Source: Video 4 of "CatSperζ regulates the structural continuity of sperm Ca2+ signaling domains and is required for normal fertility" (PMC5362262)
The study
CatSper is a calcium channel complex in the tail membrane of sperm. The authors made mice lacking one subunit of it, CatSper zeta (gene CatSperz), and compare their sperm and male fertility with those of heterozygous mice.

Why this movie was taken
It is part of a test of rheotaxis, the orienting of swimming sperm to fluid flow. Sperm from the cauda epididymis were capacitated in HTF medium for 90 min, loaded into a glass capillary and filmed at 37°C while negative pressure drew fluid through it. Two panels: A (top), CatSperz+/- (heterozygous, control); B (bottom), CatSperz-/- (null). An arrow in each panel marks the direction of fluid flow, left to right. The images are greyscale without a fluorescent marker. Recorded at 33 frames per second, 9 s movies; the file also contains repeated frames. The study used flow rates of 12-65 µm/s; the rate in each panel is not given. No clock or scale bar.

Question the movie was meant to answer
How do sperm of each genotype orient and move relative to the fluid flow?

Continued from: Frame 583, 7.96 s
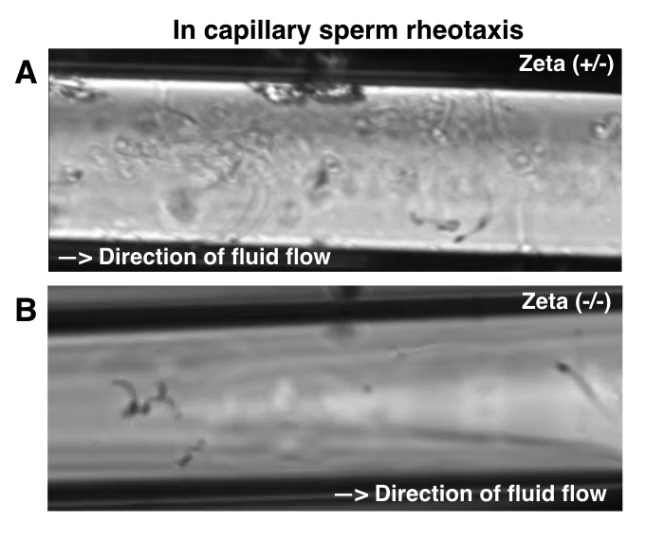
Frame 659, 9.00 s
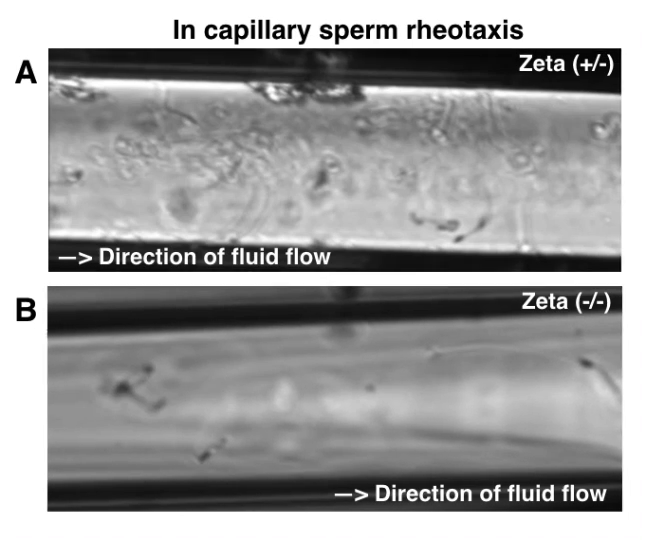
Most null sperm still lose ground to the flow, but the linked or overlapping pair resists it. Its two arches give way to a three-armed form whose dark hub and outer ends lie slightly upstream of their earlier positions, while the neighbouring cells are carried downstream. Drag alone would not produce that, so active bending probably supplies thrust, although part of the shift could come from the change of shape. This strengthens the hint that the pair was doing more than drifting.

The long-tailed cell and a fainter sperm near the upper wall, both facing upstream with tails trailing, are swept backward. Every cell then stops at once at about 8.15 s, so the rest is repeated frames, not lost motility, and only the first two tenths of a second here are informative.

Overall, sperm lacking CatSper zeta can bend, face upstream and briefly gain ground or resist flow, whereas three heterozygous sperm kept swimming upstream, two of them across most of the field. That fits weaker thrust without normal CatSper, but few cells and unstated flow rates leave it unproven.

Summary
A sperm's rheotaxis combines shear, thought to turn its head upstream near a surface (in human sperm the turn looks passive [PMC4804285]), with flagellar thrust, which must exceed the local flow for the cell to advance. CatSper calcium entry is known to support the powerful bending that supplies thrust. The panels play in sequence: heterozygous sperm move from 0.41 to 4.10 s, null sperm from 4.51 to about 8.15 s, and all else is repeated frames. Most heterozygous sperm drift downstream, including upstream-facing ones, but three swim upstream. One enters at about 1.2 s, crosses to the lower wall and back, and leaves upstream by 3.6 s, covering nearly nine-tenths of the field; a second covers almost four-fifths (2.02-4.10 s); a third advances from about 2.9 s. A cross-flow sperm stalls at its head while its tail swings downstream (2.5-3.1 s), then drifts off facing upstream. Most null sperm drift downstream, some with heads upstream. One gains ground briefly (4.8-5.1 s), one holds station near a wall (about 5.9-6.8 s), and a linked or overlapping pair shifts slightly upstream (7.96-8.15 s).

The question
The movie answers this in part. Both genotypes include upstream-facing sperm, and most cells of both are carried downstream. Three heterozygous sperm sustain upstream swimming (1.2-4.10 s). Null sperm bend their flagella and resist the flow, with one short upstream gain, but none swims upstream for long. This fits weaker thrust without CatSper zeta, with alignment at least partly preserved; other work suggests that the channel still conducts when a cytosolic subunit is missing, though with less current or altered regulation [PMC10055175]. It does not establish a defect: few cells are visible, many leave focus, and although drift looks similar in the two panels, flow rates and magnification are unstated. One heterozygous sperm was followed turning upstream; no null turn was followed from start to finish.

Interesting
1. Facing upstream does not ensure progress: aligned sperm of both genotypes are swept backward (heterozygous 0.4-4.10 s; null 4.51-8.15 s), often beside heterozygous swimmers going the other way. Alignment may need less thrust than advance. I am fairly sure of the observation, less of the cause. Tracking heading and velocity across stepped flow rates, with beads and dead sperm as controls, would separate them.

2. A heterozygous sperm turns from nearly across the flow (tail about 75-80 degrees from it) to mostly upstream (30-40 degrees), chiefly while its head is stalled near the glass (2.5-3.1 s). Brief adhesion could be the pivot and shear the torque, with no visible change of beat. Confidence is high for the turn, moderate for the cause. Comparing live, immotile and CatSper-null sperm on non-adhesive glass would test it.

3. Null sperm bend strongly enough to gain ground briefly (4.8-5.1 s) or hold station near a wall (about 5.9-6.8 s), but not to keep advancing. Residual motility may suffice only in weak or near-wall flow; indeed the brief gain comes while the flow is still building up. Confidence is moderate. High-speed imaging of beat shape and rolling at known depth, with measured local flow, would test it.

